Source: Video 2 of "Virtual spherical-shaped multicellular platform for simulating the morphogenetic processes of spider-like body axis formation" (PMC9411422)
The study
The authors build a computer model of a sphere covered by a single layer of epithelial cells, to simulate how the early embryo of the common house spider Parasteatoda tepidariorum takes shape. They also film live spider embryos for comparison with the model.

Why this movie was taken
It is part of the basic description of cell behaviour in the real embryo, during the period when the germ disc is remodelled into a germ band. It shows the future thoracic region of the ectoderm in one live embryo, with no genetic or drug treatment described. Vital dyes were injected into the perivitelline space: SPY505-DNA labels DNA and SPY555-actin labels F-actin. Three panels show the same field: DNA alone (left, grey), actin alone (middle, grey), and the merge (right, DNA magenta, actin green). Each frame is an in-focus image made from 2-µm optical sections, 5 min apart, for 2 h (53 to 55 h after egg laying). The clock, apparently hours:minutes, runs from 00:00 to 02:00. The scale of the movie is not stated.

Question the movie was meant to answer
What do individual ectoderm cells do, in position, shape and number, over these two hours?

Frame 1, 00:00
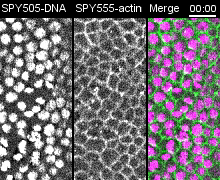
The thoracic ectoderm of this spider embryo is a single epithelial sheet on the surface of a yolky egg, caught as the radially symmetric germ disc becomes an elongated germ band. SPY505-DNA marks one nucleus or set of chromosomes per cell, and SPY555-actin marks the cortical F-actin beneath the membranes. In other epithelia, actomyosin pulling on these cortices, balanced by cadherin adhesion, sets cell shape and lets neighbours exchange places without opening the sheet; division adds cells and can relax or redirect tension. The movie asks how much each behaviour, movement, shape change and division, contributes over two hours.

At the start the sheet is continuous and tightly packed, with actin outlining irregular polygons of unequal size and no gaps. Cells are not in step in the cell cycle: many hold large, round interphase-like nuclei, while others, especially midway down the field and below, hold small, bright, elongated DNA bodies, some closely paired. These are probably condensed chromosomes or newly separated daughters, though a single frame cannot separate mitosis from crowding or a dying cell. Some broad, rounded outlines among the lower cells may be cells swelling for division. Fainter nuclei probably lie deeper or took up less dye. Cell movement cannot yet be judged.

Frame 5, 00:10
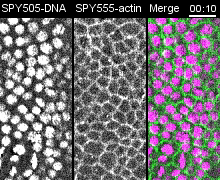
The ectoderm is proliferating asynchronously, and several cells move through identifiable mitotic stages in these ten minutes. In one broad, rounded cell low in the field, a ragged DNA clump narrows into a bright bar, as expected when prometaphase chromosomes align into a metaphase plate seen edge-on. Its swollen outline supports the earlier guess of mitotic rounding. In the rounded neighbour, a tilted DNA bar now looks broader and rounder, probably because the plate turned, though no daughters are resolved. At the upper edge, a nucleus turns coarsely granular as its cell outline broadens, suggesting chromosome condensation before division.

Midway down, several small, compact bodies become rounder, and some dimmer, which fits daughters decondensing their chromatin after an earlier division rather than dying cells.

Most nuclei keep their neighbours while shifting together, more in the upper sheet than the lower. That may be slight tissue compression or whole-embryo drift; I see no clear neighbour exchange. The actin network stays continuous throughout.

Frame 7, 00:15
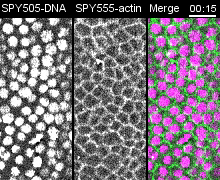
Division advances in three cells, and one of them now adds a cell to the sheet. In the lower rounded cell whose plate had seemed to turn, the single DNA mass is replaced by two smaller, well-separated bodies, with actin apparently outlining two cells. Chromosome separation and probably furrowing thus fit within about five minutes. Its neighbour's bar is now a broad oval with no resolved daughters, most likely a plate rotated with its spindle. Just above, a ragged clump narrows into a tilted bar inside a broad outline, consistent with metaphase alignment. At the upper edge, the granular nucleus also compacts into a bar, supporting the earlier guess of mitotic entry, while a nearby nucleus enlarges and turns granular, perhaps in prophase.

A bright patch beside one small upper cell mixes very bright and very dark specks, like patches that flashed elsewhere at 00:05, so it is probably something above the cells or an imaging effect rather than cortical contraction. Elsewhere, cells shift sideways together with neighbours largely preserved, as in drift or collective movement.

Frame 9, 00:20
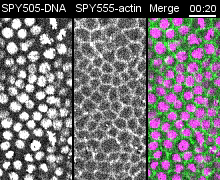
The mitotic wave of individual, unsynchronised cells continues, and a second division resolves. The lower cell whose plate had become a broad oval now gives way to two compact DNA bodies lying side by side, most likely its daughters, so it divided within the sheet.

Just above, the metaphase-like bar is replaced by a round DNA mass with a small central hole, which fits a plate turned face-on. Its spindle would then point briefly through the sheet thickness, probably while rotating, and its cell remains broad. The large DNA mass beside it becomes a ragged, elongated clump, consistent with prometaphase. In the upper sheet, one granular nucleus condenses into irregular clumps, two others form lumpy bars, and a nearby cell acquires a rounder actin outline around bright DNA, probably rounding for mitosis.

The speckled patch has gone and a nucleus remains beneath it, so no cell was visibly extruded there. Most cells shift together with their neighbours, so drift or bulk tissue flow still explains the movement better than intercalation.

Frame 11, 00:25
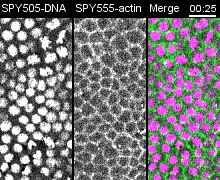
A third division resolves low in the sheet. The cell whose chromosomes formed a ring at the last time point now holds two compact, notched DNA bodies well apart, as expected of sister chromosome sets in late anaphase or telophase. They lie side by side within the epithelium, supporting the idea that its spindle was only briefly tilted and then swung back into the plane, so both daughters can stay in the layer. Furrowing is not clearly resolved by actin. Beside it, the ragged chromosomes tighten into a thick, slanted bar inside a broad, round cortex, consistent with metaphase alignment.

Mitotic entry now clusters in the upper sheet: three granular nuclei become lumpy, condensed masses, one clump stays ragged within a rounded cell, and one bar turns broad and two-lobed, either a rotating plate or early separation. This suggests loose local synchrony, perhaps from shared cell-cycle history.

The sheet shifts almost as one, keeping neighbours together, so drift remains likely.

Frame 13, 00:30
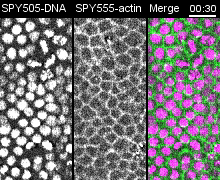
The upper cluster of mitotic cells advances together, supporting loose local synchrony. Three lumpy or ragged chromosome masses condense into narrow bars, as expected when microtubules gather chromosomes onto the metaphase plate; alignment here fits within one five-minute step. Their bars point in different directions, so the cells share timing but no obvious common division axis. Broad, rounded actin outlines around them fit mitotic rounding.

At the upper edge, the broad two-lobed mass is replaced by two compact bodies on either side of its expected position, most likely sister chromosome sets. This favours early separation over a rotating plate. A nearby bar opens into a broad, perforated mass, probably a plate turned face-on, while another stays clumped with gaps, either tilted or still aligning.

Low in the field, the slanted plate thickens without resolved daughters. Interphase neighbours shift mostly together, so drift or bulk flow remains likelier than intercalation.

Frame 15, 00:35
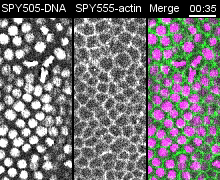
Two more divisions enlarge the sheet. At the upper edge, the cell with the perforated chromosome mass now holds two compact bodies on either side of its expected position, so a plate probably seen face-on gave daughters lying side by side within five minutes. Low in the field, the slanted plate is replaced by two bodies separated across its long axis, as expected when anaphase moves sister chromosomes perpendicular to the metaphase plate. A broad cortex remains there without a clear furrow.

In the upper cluster, one metaphase bar becomes a large round mass, most likely another plate turning face-on. This recurrent tilt before in-plane division suggests that spindles swing in metaphase, probably through cortical pulling on astral microtubules. The gapped clump narrows into a bar, so it was still aligning; two neighbouring bars stay at metaphase inside rounded actin outlines.

The earlier sister pair near the top pivots slightly, but most interphase cells shift together, without clear neighbour exchange.

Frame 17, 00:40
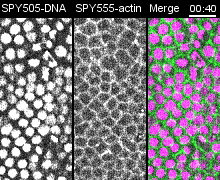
The upper mitotic cluster now passes into anaphase and adds cells to the sheet. The rounded chromosome mass is replaced by two compact bodies side by side, confirming a face-on plate whose spindle returned to the epithelial plane within five minutes. Below it, the tilted metaphase bar splits into two bodies across its long axis, while its round cortex becomes an elongated outline, as expected when anaphase spindle elongation stretches the cell before cleavage. These two divisions point in different directions, so they show no shared axis. One neighbouring plate broadens to an oval, probably by tilting; another stays barlike, so synchrony is only approximate.

Low in the field, the sister bodies move farther apart and an actin boundary now appears between them, consistent with furrowing about five minutes after separation was first seen. Cytokinesis therefore visibly lags chromosome separation here.

Interphase cells shift sideways with neighbours retained, less in the lowest sheet; this uneven movement hints at tissue deformation beyond simple drift.

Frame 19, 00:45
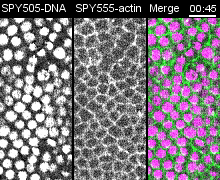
A third member of the upper cluster divides while two earlier divisions proceed toward cleavage. The broad oval plate is replaced by two closely spaced DNA bodies, most likely early anaphase, lying side by side in the sheet. The sisters of the two pairs above it move about a third and about 60% farther apart, probably by spindle elongation, and their bodies stay compact. Actin now crosses the space between the sisters of the tilted pair, suggesting furrowing within about five minutes of their separation, as in the lower cell. For the other pair, the boundary is less clear.

The remaining bar becomes a wide, perforated DNA mass inside a large, round cortex. This is probably another plate turned face-on, so it may be the next to divide. Low in the field, the sisters stop separating and one fills out, consistent with telophase chromatin beginning to decondense.

Surrounding interphase cells keep their neighbours and shift together, slightly less in the upper sheet where the divisions are under way than lower down, so modest deformation may accompany drift.

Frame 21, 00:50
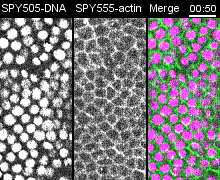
The last member of the upper cluster now divides, so the plates that lined up there around 00:30 have all separated within about twenty minutes. The perforated chromosome mass has given way to two narrow bodies well apart across its expected position, again supporting a face-on plate whose spindle returned to the sheet plane. The pair just above, barely split last time, nearly doubles its separation, probably through spindle elongation in anaphase. Daughters of these two divisions now lie close together, but their narrow DNA bodies are oriented as expected if each belongs to a more distant sister.

The two older pairs instead draw closer together by about a fifth. This fits telophase, with the spindle disassembling and the stretched cells relaxing or being squeezed by neighbours. Actin appears to separate the newest daughters, though the furrow is faint.

The interphase sheet also begins to rearrange. Midway down, two cells stacked along the field's long axis shared a short actin edge until about 00:35; that edge has now shrunk to a point where four cells meet, the halfway state of a neighbour exchange. Upper cells moved sideways only about a quarter as far as lower ones over this interval, so the tissue shears a little, perhaps pushed by the divisions.

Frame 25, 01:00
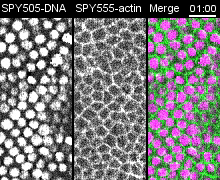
The upper cluster is moving from division back to interphase, with no new chromosome separation clearly visible there. The narrow, compact sister bodies fill out into rounder nuclei over ten minutes, as expected when chromosomes decondense and nuclear envelopes re-form. This slower recovery contrasts with the roughly five-minute step from metaphase to separation. Continuous actin outlines run between the daughters, so they appear to be settling as separate cells within the closed sheet.

Mitotic entry continues beside them. One large nucleus enlarges with a smooth outline, then turns ragged and lumpy within five minutes inside a broad cortex, probably late prophase or prometaphase with the envelope breaking down. It trails the cluster by about half an hour, so local synchrony is loose.

The sheet shifts almost uniformly with neighbours kept, supporting drift. Several nuclei on one flank of the middle and lower field dim together, probably because the curved surface leaves focus there; sinking cells cannot be excluded.

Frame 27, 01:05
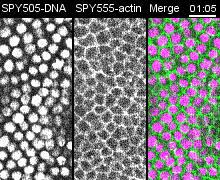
The trailing mitotic cell in the upper sheet moves further into prometaphase. Its lumpy DNA mass draws into a smaller, star-shaped clump with projecting arms, as expected once the nuclear envelope has broken down and microtubules begin gathering chromosomes toward a plate. It has not yet aligned, and no chromosome separation is clearly visible elsewhere, so division has slowed since the cluster finished. The recent daughters nearby keep round, smooth nuclei, fitting a return to interphase. A few large, grainy nuclei lower down could be preparing to divide, but they have not condensed.

The sheet's movement is less uniform than I described at 01:00. Cells on one side move inward about one and a half times as far as those on the opposite, dimmer flank, so the field narrows by roughly 2% in five minutes. This could be real narrowing of the tissue, as convergence would produce, but a curved embryo rolling until that flank is foreshortened would look similar over one interval. The four cells midway down still meet at a point, so their exchange is not complete, and the actin network stays closed.

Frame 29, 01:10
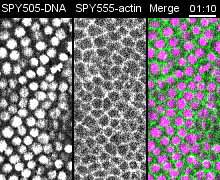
The trailing mitotic cell in the upper sheet is now gathering its chromosomes toward a metaphase plate. Its star-shaped DNA clump has become a narrow, tilted bar with ragged ends and side projections, as expected when spindle microtubules have captured most chromosomes but some are not yet aligned. Its actin outline is now one of the largest and roundest in the sheet, fitting mitotic rounding, in which a stiffened cortex and raised internal pressure probably make room for the spindle. No sister sets are resolved here or clearly elsewhere, and the large grainy nuclei lower down remain uncondensed, so division is still in a lull.

The whole sheet now shifts back sideways by about as much as it moved at 01:05, yet the crowding gained then is not released. Foreshortening by rolling should have reversed, so real narrowing of the tissue becomes more likely. Cells move mainly along the field's long axis, slightly farther in the lower sheet, which lengthens the tissue by under 1%. Neighbours are largely kept, and the actin network stays closed.

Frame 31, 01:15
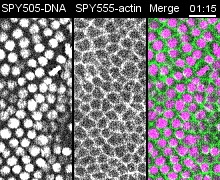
The trailing mitotic cell completes chromosome alignment. Its ragged DNA bar becomes a smoother, thicker bar without the side projections, as expected at metaphase once the last chromosomes join the plate, and its cortex stays large and round. No sister sets have separated. At the sheet's near edge, an elongated, uneven DNA body drifts into view and may be another mitotic cell, but it is cut off.

Midway down, four cells that had met at a point for about half an hour now begin to exchange neighbours: a short actin edge opens between the two side-by-side cells, and the two cells stacked lengthwise no longer touch. The lower sheet again moves slightly farther along the field's long axis than the upper, so the tissue keeps lengthening a little. Exchange in this direction, side neighbours gained and lengthwise neighbours lost, narrows and lengthens a sheet; in the fly germ band it drives most of the early elongation (PMC11756375).

The lower flank's dim nuclei form a local patch, with bright nuclei now visible beyond it, so smooth curvature alone explains the dimming less well than I suggested at 01:00. Nuclei lying deeper, or a local dip, are possible; actin outlines still cover the patch.

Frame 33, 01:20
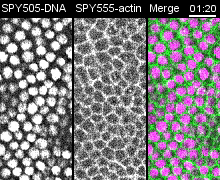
The trailing mitotic cell in the upper sheet is probably still in metaphase, with its plate turning toward the viewer. Its tilted chromosome bar has become a broad, irregular mass inside a cortex that stays large and round, and no sister sets are resolved. Earlier plates that opened this way separated within about five minutes, so spindle swinging before an in-plane division fits, although the first moments of anaphase could look similar.

Another cell in the upper sheet may be following: its nucleus swells and turns grainier, as expected in late G2 or early prophase, but its chromosomes have not condensed, and a small focus change could contribute.

Cells in the upper sheet move sideways while those in the lower sheet barely do, so the tissue shears or turns slightly. Along the field's long axis, middle cells now move as far as lower ones, so the lengthwise stretching suggested at 01:15 is not sustained throughout. Neighbours are largely kept.

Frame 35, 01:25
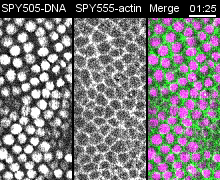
The trailing mitotic cell in the upper sheet has divided, ending the lull. Its broad chromosome mass gives way to two compact DNA bodies on either side of its expected position, well apart, as expected in late anaphase or telophase. They lie in the sheet plane, mainly along the field's long axis. The 01:20 broadening was therefore probably a plate turning or the onset of anaphase. This cell took about 25 minutes from visible condensation at 01:00 to separation, with only the last five covering anaphase. The large round cortex is replaced by smaller outlines near the sisters, suggesting cleavage is under way, though the furrow is not clearly resolved.

The grainy nucleus I proposed at 01:20 as entering prophase now looks smaller and remains uncondensed, so that reading is weakened.

The sideways shear noted at 01:20 stops, but lower cells move along the field's long axis about twice as far as upper ones. The tissue lengthens by about 1.6% in five minutes, one of the largest steps so far, so it is stretching as well as drifting.

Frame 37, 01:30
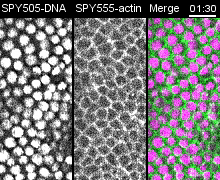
The ectoderm's most recent division is passing through telophase, with the sheet still closed. The sister chromosome sets most likely to come from the trailing upper cell stay compact and lie farther apart by about a tenth, after most of their separation occurred in the previous interval. That fits the end of spindle elongation. Both sets now look notched and flattened across the line joining them, as expected of chromosomes pulled toward opposite poles and not yet decondensed. A DNA-poor gap separates them, and an actin arc now appears to border the lower daughter on the side facing its sister, suggesting cleavage, though the furrow is not cleanly resolved.

No new metaphase plate or chromosome separation is clear. A broad lower cell keeps its large, grainy nucleus without condensing. A faint DNA body becomes clearer among upper nuclei, probably a deeper nucleus entering focus.

A second neighbour exchange becomes clear just below the upper group of daughters. Two side-by-side cells now share a short actin edge where four cells had met at a point, separating a daughter of the last cluster division from the cell lengthwise below it. That lower cell also took part in the first exchange, so one cell can rearrange more than once. Most cells still shift lengthwise together.

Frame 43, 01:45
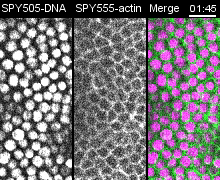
The newest daughters finish telophase and begin returning to interphase. Their notched, flattened sister chromosome sets become rounder within about five minutes and smooth, round nuclei by 01:45, as expected when chromosomes decondense and envelopes re-form. The nuclei draw about a fifth closer and their axis tilts slightly, repeating the upper cluster's behaviour after 00:45; spindle disassembly and relaxation of the stretched cells probably allow this. No new metaphase plate or chromosome separation is clear, and the broad lower cell keeps its large, grainy nucleus, so division again pauses.

Actin outlines fade progressively on one flank while many nuclei there stay distinct. The imaged plane has probably dropped below the apical cortex, so this is weak evidence for actin disassembly.

With division paused, the sheet keeps converging. It narrows by about another 2% over these fifteen minutes, and both new side-by-side contacts stay open. The actin edges between those cells are clear away from the fading flank, so the exchanges have not reversed.

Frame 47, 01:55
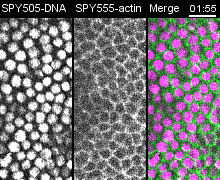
The division pause ends as a cell low on one flank enters mitosis. Its large, grainy nucleus keeps a rounded outline at 01:50, then becomes a compact, irregular DNA mass with a projecting arm by 01:55, as expected in prometaphase after envelope breakdown. A broad, rounded actin outline surrounds it, fitting mitotic rounding. No plate or sister sets are resolved; the other large nuclei nearby stay round, so entry is again individual.

Actin outlines on the fading flank sharpen slightly toward its two ends but stay blurred in between, with contrast still well below the 01:25 level. A drop in the imaged plane remains the likelier cause, because cells at that flank still have nuclei and the new mitotic cell there has a clear cortex, but real thinning is not excluded. Midway through the upper sheet, a few nuclei dim and become patchier while immediate neighbours stay bright. They may be settling deeper in the crowded layer, but focus could also explain this, and I see no clear loss of cells.

Upper cells travel sideways about twice as far as lower ones, and lower cells a little farther lengthwise, so slight shear and lengthening accompany the common shift.

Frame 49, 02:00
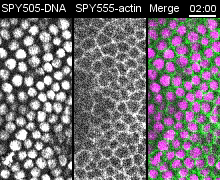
The cell low on one flank moves from prometaphase toward metaphase as the movie ends. Its compact, one-armed chromosome mass becomes a longer, tilted bar with ragged ends, as expected when microtubules gather chromosomes onto a plate, inside one of the sheet's largest, roundest actin cortices. No sister sets are resolved, so its division falls outside the recording.

The patchy upper nuclei noted at 01:55 mostly look broader and brighter again, which favours a focus shift over cells settling deeper. One nearby nucleus also enlarges and turns grainy, but does not condense.

Upper cells move lengthwise several times farther than lower ones, away from them, lengthening the tissue by about 1.6% in this step. It adds to a slow convergent extension: nuclei followed from 01:00 are now about 10% closer together across the field and about 6% farther apart along it. Two neighbour exchanges in that hour had the matching direction. Rolling fits poorly, because the sheet has made little net sideways movement.

Over two hours, about eleven resolved divisions added cells while the actin network stayed closed, except where one flank left focus.

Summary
The thoracic ectoderm remodels as a closed epithelium in which cells divide, exchange neighbours and slowly converge and extend. I resolved about eleven divisions. Four low in the sheet separated between 00:15 and 00:35, and six in the upper sheet between 00:30 and 00:50. A trailing upper cell condensed its chromosomes at 01:00 and had separated by 01:25; another entered mitosis at 01:55 and was still aligning at 02:00. Mitotic cells took broad, round outlines, plates gave way to separated sisters within one or two 5-min steps, furrow actin appeared about 5 min later, and nuclei rounded over roughly 10–15 min. Cells drifted together by about four cell spacings along the field. Beneath that drift, the first hour brought mainly a slight shear; in the second, nuclei came about 10% closer across the field and about 6% farther apart along it. Two clear neighbour exchanges had the matching direction. In the fly germ band, similar exchanges drive most early elongation, with myosin II on the shrinking edges (PMC11756375); this movie does not show myosin or force.

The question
The movie answers this largely. Number: individual cells divide into two, as in 00:15–00:25, 00:30–00:50 and 01:20–01:25; net growth is not measured, because cells enter and leave the field. Shape: unequal polygons round for mitosis (00:30, 01:20, 02:00) and settle as smaller daughters by 01:00 and 01:45; on one flank actin fades after 01:30, so shape is hard to read there. Position: most neighbours are kept, but midway down two cells stacked lengthwise shrank their shared edge to a four-cell point by about 00:50, and the cells beside them made a new contact from 01:15. A second group did so by 01:30. This is the cell behaviour of convergent extension, here slow, taking most of an hour per exchange. Rolling of the embryo cannot swap neighbours, and fits the narrowing poorly because net sideways drift was small; it could still add to the lengthening. How much exchange, division and cell shape each contribute is not separated; outlining every cell in a wider field would settle that.

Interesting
First, divisions cluster by region: paired small nuclei midway down at 00:00 suggest earlier divisions, followed by the lower and then upper groups. The clear narrowing and lengthening came after these clusters. Division might loosen the sheet for rearrangement, and one cluster daughter took part in an exchange, but timing in one embryo proves neither. Blocking division and tracking exchanges would test it.

Second, several plates seemed to turn face-on before daughters separated in the sheet (00:20–00:25, 00:30–00:35, 00:45–00:50). In the fly wing disc, spindle angles also vary widely until partway through metaphase, then settle into the plane, a process needing Mud but not Pins (PMC4958339). I am moderately sure of the tilt here; live tubulin with fast, thin z-sections, then Mud knockdown, would test it.

Third, dim, patchy nuclei recur on the flanks from 01:00. They could be deeper cells, nuclei at different heights in a crowded layer, or simply out of focus. My confidence is low; full z-stacks with a membrane marker would separate these.

